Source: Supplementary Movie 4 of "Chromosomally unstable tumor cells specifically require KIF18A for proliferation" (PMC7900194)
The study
The authors use siRNA to knock down kinesins that act on spindle microtubules, chiefly KIF18A, in chromosomally unstable and near-diploid human cell lines, and examine proliferation, mitosis and spindle shape.

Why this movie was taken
It shows a living MDA-MB-231 cell (human triple-negative breast cancer line, chromosomally unstable) treated with siRNAs against both KIF18A and MAD2. MAD2 is needed for the spindle checkpoint to hold cells in mitosis, so the double knockdown helps separate effects of KIF18A loss from effects of time spent in mitosis. The only label is siR-tubulin, a live dye for microtubules, shown in greyscale; DNA and centrosomes are not labelled. Single panel, 40x objective, one image every 2 min; 69 frames, so about 2 h 16 min if every image is kept. No clock or scale bar is visible in the first and last frames.

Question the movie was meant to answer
How are the microtubules and spindle poles arranged in a cell depleted of both proteins, and does that arrangement change over time?

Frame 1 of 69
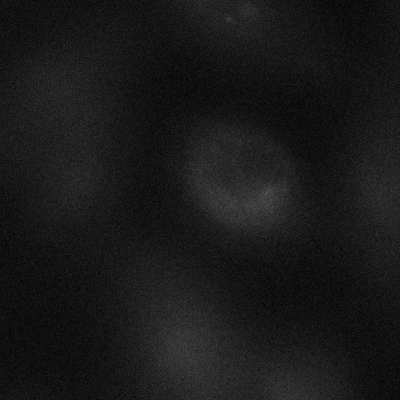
The cell at the centre is about to show how a tumour cell builds a spindle without two proteins. Normally, duplicated centrosomes separate as a cell enters mitosis, nucleate dynamic microtubules and become the two poles of a spindle. KIF18A, a plus-end motor, accumulates at the tips of kinetochore microtubules and damps their growth and shrinkage, which keeps chromosomes near the equator. MAD2 delays anaphase until kinetochores are attached. With both depleted, the cell should not be held long in mitosis, so any pole defect that appears is harder to blame on a prolonged arrest. siR-tubulin binds microtubule polymer, so its signal reports where microtubules are concentrated.

The cell has not yet built a spindle. Its microtubules surround a darker, tubulin-poor interior, most likely the nucleus still excluding tubulin, and are densest in a crescent along one side. A slightly brighter spot within that crescent is probably a centrosome region, though without a centrosome marker I can't count centrosomes. The compact, rounded outline compared with the diffuse neighbours suggests late G2 or prophase, but an interphase cell could look similar, especially as the weak signal is partly out of focus.

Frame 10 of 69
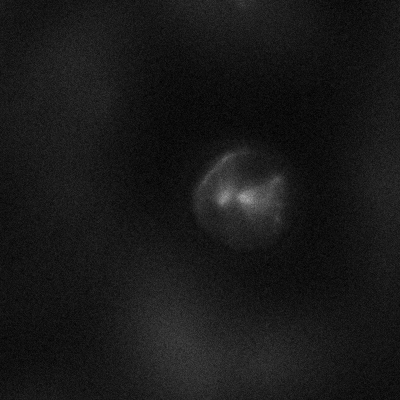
The cell has entered mitosis: over about 18 minutes it rounded up and replaced its interphase-like microtubule shell with two asters, which supports the earlier late G2/prophase reading. The spot in the crescent sharpened into a focus beside the tubulin-poor interior by frame 3, and a fainter second focus appeared on another side by frame 5. These are probably separated centrosomes, recruiting γ-tubulin and nucleating more microtubules as they mature.

The fast phase came between frames 7 and 10, when both foci moved inward, ended up close together and brightened strongly. Microtubules entering the former nuclear space suggests the envelope has broken down, letting the asters reach the chromosomes. Fibres fan outward from the foci toward the cortex, with little spindle visible between them. Such close poles can be transient in prometaphase, before Eg5 pushes them apart, or reflect a tilted axis, so this isn't yet evidence of a KIF18A defect.

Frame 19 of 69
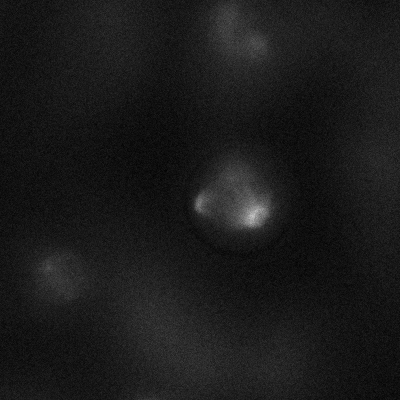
The cell built a bipolar spindle and then began to lose that bipolarity. Within about 6 minutes the two close asters moved apart and dense fibres joined them into a spindle with two focused poles, so their closeness was a transient prometaphase state or a tilted axis. Eg5 sliding antiparallel microtubules probably helped drive them apart.

From about frame 14 one pole broadened and dimmed, and by frame 17 its microtubules had divided between a small, tight focus and a dimmer, diffuse mass, making the spindle three-cornered; the opposite pole stayed compact and bright. This arrangement persists at frame 19. The pole probably split under spindle forces: without KIF18A, poorly restrained kinetochore microtubules may strain the pericentriolar material. Unclustering of extra centrosomes, centriole disengagement or a third pole rotating into view could look similar. The division was complete within about 10 minutes of the spindle becoming bipolar, so a long mitotic arrest isn't needed to explain it.

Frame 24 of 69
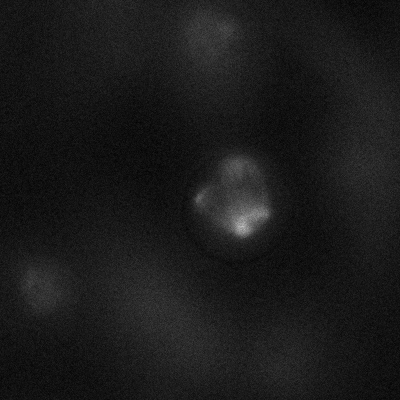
The second original pole is now coming apart too, taking the spindle from three-cornered toward four-cornered. This pole, compact at frame 19, first spread into a broad patch over about 6 minutes. By frames 23 to 24 its microtubules had resolved into a brighter focus and a dimmer one beside it, still joined by dense fibres. The diffuse third mass became a better-defined cap, either gathering microtubules or moving into focus, while the small focus persisted but dimmed.

Sequential splitting of both poles fits pericentriolar material yielding to spindle forces, but centriole disengagement or extra centrosomes unclustering remain possible. In HeLa cells lacking the kinetochore protein CENP-W, poles that came apart included both split centrioles and fragments without centrioles (PMC4198083). Without a centrosome marker, I can't tell which kind each corner is here.

About 28 minutes after probable envelope breakdown, the small and brightest foci are no farther apart than at frame 19 and no furrow shows, so anaphase has probably not begun. A control-siRNA cell filmed with the same dye took about 95 minutes from this stage to anaphase, so this isn't yet a long mitosis and says little about how complete the MAD2 knockdown is. The dimmer zone below the cap may be where chromosomes exclude microtubules, though I can't judge that without DNA.

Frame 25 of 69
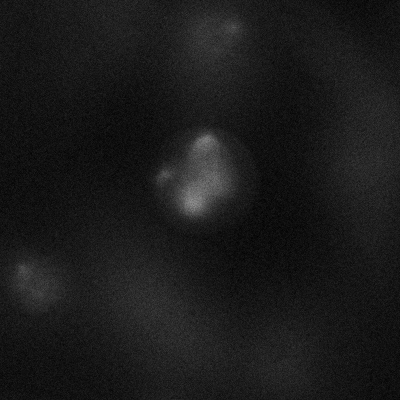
The spindle remains multipolar, but the whole mitotic cell has shifted or rolled, so we now see that spindle from a different angle or depth. All its parts moved together by a good fraction of a cell width in one interval, while the neighbours hardly moved. Rounded mitotic cells have weak adhesions, so this one was probably displaced. Neighbours also show sharper spots, so the focal plane may have changed too.

The third pole's cap is now narrower and better defined, about as far from the brightest focus as before, so the spindle hasn't elongated. The small lateral focus persists, with only faint microtubule signal linking it to the main body. The dimmer partner of the brightest focus has blurred into a broad shoulder; tilt or defocus could do this, so I wouldn't call it re-clustering.

Microtubule signal now fills the dim zone below the cap, probably because the tilt lays fibres over it in our view. No furrow is visible.

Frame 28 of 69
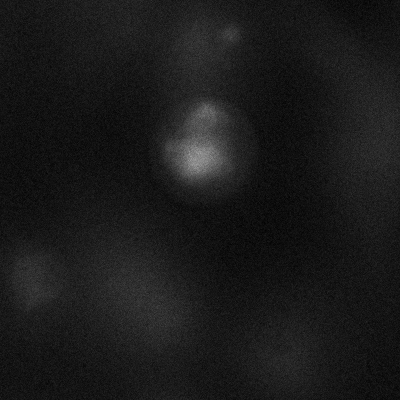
The spindle is still multipolar and the cell still mitotic, with its poles now crowded together in our view, probably because the rounded cell keeps rolling. The cap of the third pole and the brightest focus drew closer, most sharply by frame 27, then moved slightly apart again. Meanwhile the brightest focus and its shoulder became one broad, dense mass. Tilt would foreshorten the spindle and stack its fibres along the line of sight; the lost spot in a neighbouring cell suggests that focus also drifted. Real inward pole movement, through weaker Eg5 outward sliding or motor-driven clustering by HSET, could look similar.

The small lateral focus stayed distinct until frame 27, then faded into a shoulder beside the mass, so I wouldn't call it re-clustered yet.

About 36 minutes after probable envelope breakdown, the cell remains round, with no furrow or sustained pole separation to suggest anaphase. That is still well short of the roughly 95 minutes a control-siRNA cell took under the same dye, so its continued mitosis doesn't reveal checkpoint state.

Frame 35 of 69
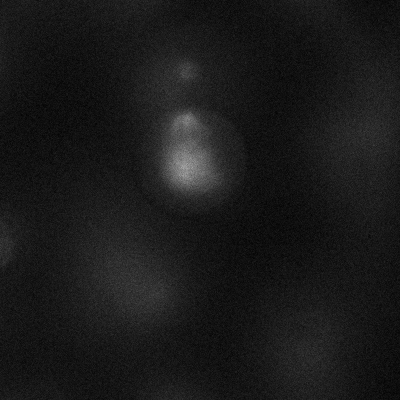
The cell stays in mitosis with a disorganised, multipolar-looking spindle, and nothing over these 14 minutes looks like recovery of two clean poles or anaphase. The third pole's cap tightened into a narrow apex near the cortex, with fibres spreading from it into the dense main mass; their spacing barely changed, so the spindle neither elongated nor collapsed.

The small lateral focus was gone as a distinct shoulder by frame 30, when a dim lobe appeared on the opposite flank of the main mass. By frame 35 that lobe was only a low shoulder. Poles may be merging and splitting again through competing clustering and outward forces, but a spindle rotating in a rolling cell would give the same sequence, so I can't give a pole count. In CENP-W-depleted HeLa cells, pole splitting also comes with large-scale spindle rolling (PMC4198083). The separate spot beyond the cell's round edge lies in a dim, out-of-focus neighbour that was about a cell width away at frame 24 and has come closer since, so it isn't another pole.

About 50 minutes after probable envelope breakdown there is still no furrow. MAD2-depleted cells of other lines usually exit faster, but the control-siRNA cell under this dye needed nearly twice as long, so incomplete MAD2 loss isn't the only explanation.

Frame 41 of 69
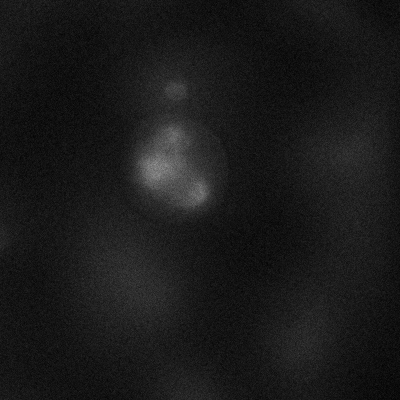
The spindle is opening back into a clear three-cornered array as the dense main mass resolves into two poles. The low shoulder lengthened into a lobe by frame 37, and over frames 39 to 41 its microtubules gathered into a focus near the cortex, still joined to the main mass by dimmer fibres. The main mass shifted toward the opposite cortex, while the apex and new focus stayed about as far apart. Eg5 sliding or cortical dynein pulling could separate these poles, but the main mass also dimmed, as expected if stacked fibres were rotating into the image plane. So the new focus may be an earlier pole returning to view.

About 62 minutes after probable envelope breakdown, the cell is still round. Spreading limited to one pair of poles doesn't establish multipolar anaphase without DNA.

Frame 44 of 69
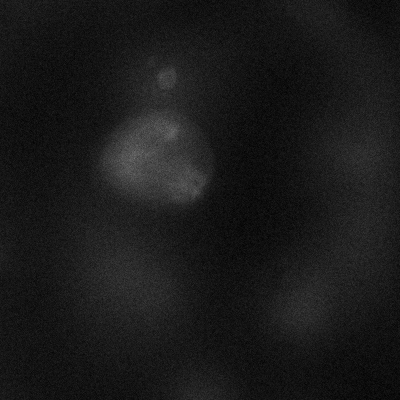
The cell now looks as if it may be leaving mitosis with its spindle still three-cornered. Over 6 minutes the broad main pole moved 20 to 30% farther from both other poles, while those two stayed about as far apart. The cell bulged with it, turning from round to a blunt triangle, and all three foci dimmed as microtubule signal spread through the cytoplasm, including areas that had been dark. By frame 44 the pole last seen forming near the cortex is a diffuse cap with a small bright spot at its edge.

Falling Cdk1 activity at anaphase would probably do this: spindle fibres disassemble, poles are pulled toward the cortex, and the rounded cell relaxes. A control-siRNA cell from the same study dimmed and spread in the same way as its two poles separated. Rotation alone explains the change in outline less well, though flattening, mitotic slippage or blur from defocus could contribute. Without DNA or a furrow, anaphase remains a guess. At about 68 minutes after probable envelope breakdown, this would be earlier than the roughly 95 minutes of that control, in keeping with a weakened checkpoint, though slower than MAD2 loss usually allows in other cell lines.

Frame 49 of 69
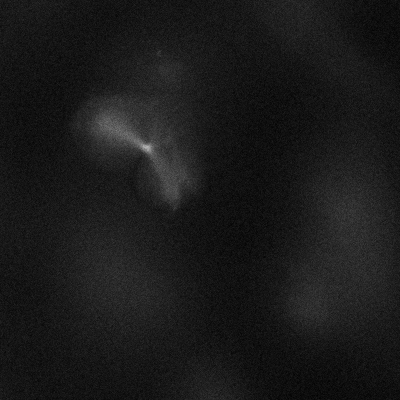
The cell has left mitosis and is dividing, which supports the anaphase suggested earlier and argues against slippage, where cells usually exit without a furrow. A cleft appeared between the broad main pole and the pole near the opposite cortex by frame 46, then deepened quickly. Over frames 47 to 49 the fibres between them were drawn into a narrow waist with a bright knot, from which microtubules fan into two lobes. This knot is probably compacted midzone becoming a midbody rather than a new pole: in other cells PRC1 and centralspindlin bundle these microtubules, while RhoA-driven actomyosin constricts around them.

The third pole fades as a focus by frame 48, leaving faint fibres beyond the knot. The sharply bent bundle and dim haze beside it may reflect a tripolar midzone or an out-of-focus third lobe, but one-sided furrowing could also bend it. Only two lobes are clear, and without DNA I can't say how chromosomes were shared.

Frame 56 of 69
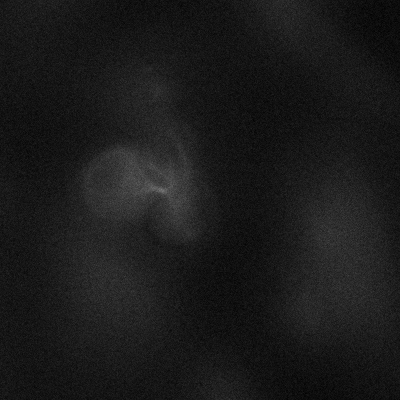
The dividing cell is now in late cytokinesis and is replacing its spindle with interphase-like microtubules. The bright knot persisted for all 14 minutes, sharpening into a short bar between the lobes from frame 53, as expected for a midbody packed with antiparallel microtubules, so I'm more confident it isn't a pole. The clearer daughter lost its polar focus and rounded up. By frame 53 its microtubules lay around a darker interior, probably a nucleus reforming and excluding tubulin as Cdk1 activity falls.

A second set of fibres branches from the knot by frames 50 to 51, and by frames 55 to 56 a long curved bundle runs along the other daughter's outer side into a dim part of it nearest the neighbour. This strengthens the case for a tripolar midzone, with both fans ending in one daughter: no cleft separates the part holding the curved bundle from the rest, so that daughter may have kept two poles. The fainter haze beyond it surrounds the neighbour's spot and was there before division, so it isn't evidence for a third daughter. The bridge hasn't visibly severed, and overall dimming may partly reflect defocus or bleaching.

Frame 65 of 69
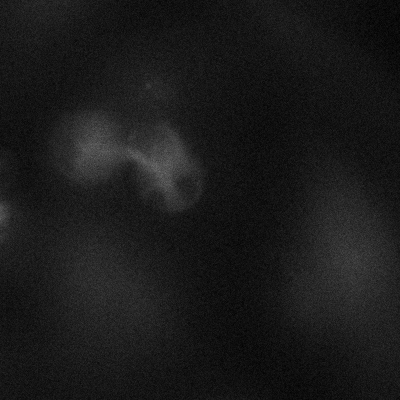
The daughters stay joined while both rebuild interphase arrays, and they have not steadily pulled apart. The compact midbody bar persisted to about frame 62, then ran on into fibres inside the less clear daughter as a longer, dimmer line by frames 63 to 65. The clearer daughter drew away by frame 63 but was as close as before at frames 64 to 65, so rolling or tilting of the pair explains this better than stretching by migration. I see no severing, so ESCRT-III-dependent abscission has probably not finished.

In the clearer daughter, microtubules gathered on the bridge-facing side from frame 61, leaving a darker far side, perhaps where the nucleus sits. Its sister came into focus as a two-lobed cell around frames 60 to 62: a rounded lobe with a paler interior on the side nearest the neighbour, and another holding a round tubulin-poor compartment and a second, fainter dark zone, with a dense microtubule band running through both. These could be separate nuclei or one lobed nucleus, as expected if this daughter kept two poles, but a vacuole or indentation could look similar without DNA.

No cleft cuts between the two lobes, and the first becomes less distinct by frame 65, so they probably belong to one daughter.

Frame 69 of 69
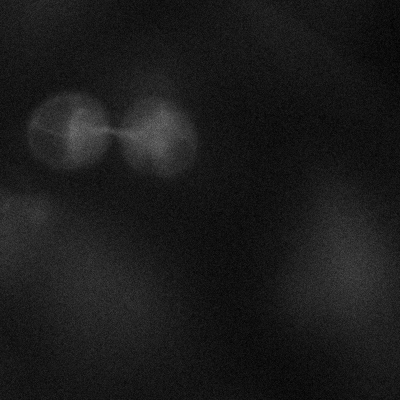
The daughters remain joined in late cytokinesis, each with an interphase-like array facing the bridge. Between frames 65 and 67 the pair swung until the bridge looked straight, and the daughter that had been a blur came into focus. Its microtubules fan from the bridge into a dense band, beyond which lies a tubulin-poor region, probably the nucleus, crossed by one fine strand. That could be a bundle over a single nucleus, a groove in a lobed one, or a gap between two, so divided dark zones in the sister are weaker evidence that it kept two poles than I suggested.

The two centres look nearly half as far apart again by frame 67 and then change little, as expected if the pair rolled into the image plane rather than crawled apart. No severing is visible. The two-lobed sister is now a single round cell about as large as the other daughter, so its two lobes belonged to one cell, and no third daughter is visible.

Overall, this spindle began bipolar, became multipolar within about 10 minutes, and yielded two clear daughters. A control-siRNA cell filmed the same way kept two poles until anaphase, but one cell of each cannot assign the instability to KIF18A loss.

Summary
A dividing cell must focus its microtubules into two poles, balancing outward sliding by motors such as Eg5 against clustering and the cohesion of pole material. KIF18A normally limits kinetochore-microtubule dynamics, and MAD2 delays anaphase until chromosomes attach.

This cell began with an interphase-like array around a probable nucleus. Two asters formed and converged by about 18 min, when the nuclear envelope had probably broken down, and built a bipolar spindle within about 6 min more. One pole broadened at about 26 min and had divided by 32 min; the other spread and resolved into two foci by 44 to 46 min. The spindle then stayed multipolar or disorganised while the cell rolled and focus drifted, reappearing as a three-cornered array at about 80 min. It probably entered anaphase at 84 to 86 min, furrowed from 90 min and formed a midbody-like knot by 96 min. One daughter looked two-lobed at about 120 min but was a single round cell by the end. At 136 min two daughters of similar size had interphase-like arrays but remained joined.

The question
The movie answers this partly. The arrangement clearly changes: two focused poles form after frame 10, one divides over frames 14 to 17, and the second comes apart by frames 23 to 24, giving several microtubule foci. Frames 41 to 44 show three foci, and frame 49 shows two main lobes. The early loss of bipolarity is the strongest evidence: it came about 14 min after probable envelope breakdown, so it did not require a long preceding arrest. In the study's other movies, a control-siRNA cell kept two poles until anaphase, and a cell given KIF18A siRNA alone split its poles only after more than 4 h in mitosis. Pole counts between frames 25 and 40 are unreliable because the cell rolled and focus drifted. Without centrosome labelling, split pole material cannot be distinguished from separated centrioles or unclustered extra centrosomes. One cell per condition cannot attribute the change to KIF18A loss.

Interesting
About 72 min passed between probable envelope breakdown and furrowing, against about 100 min in the control cell, while the cell given KIF18A siRNA alone was still in mitosis after 5 h. The second knockdown therefore probably did weaken the checkpoint. MAD2-depleted cells of other lines usually exit faster still, so some checkpoint activity, the abnormal spindle, the dye or the imaging may have slowed exit. I am fairly sure of the duration, unsure of the cause. Measuring MAD2 in the filmed cell and adding an MPS1 inhibitor would test residual checkpoint signalling.

A three-cornered spindle yielded only two clear daughters. The outer haze and spot that could suggest a third belong to a neighbour already present before division. One daughter received two fans of microtubules and was briefly two-lobed, so it may have kept two poles, which would pass on extra centrosomes or unevenly shared chromosomes. I am fairly sure of two daughters, much less sure of the poles. Z-stacks with centrin and histone markers would settle this.

The two poles came apart one after the other, roughly 12 min apart. Unequal force or unequal pole cohesion, perhaps linked to centrosome age, could explain this. I am moderately sure of the order, though tilt could affect it. Live centrin and pericentrin imaging, with an older-centriole marker, would show which pole splits first and whether each fragment holds a centriole.

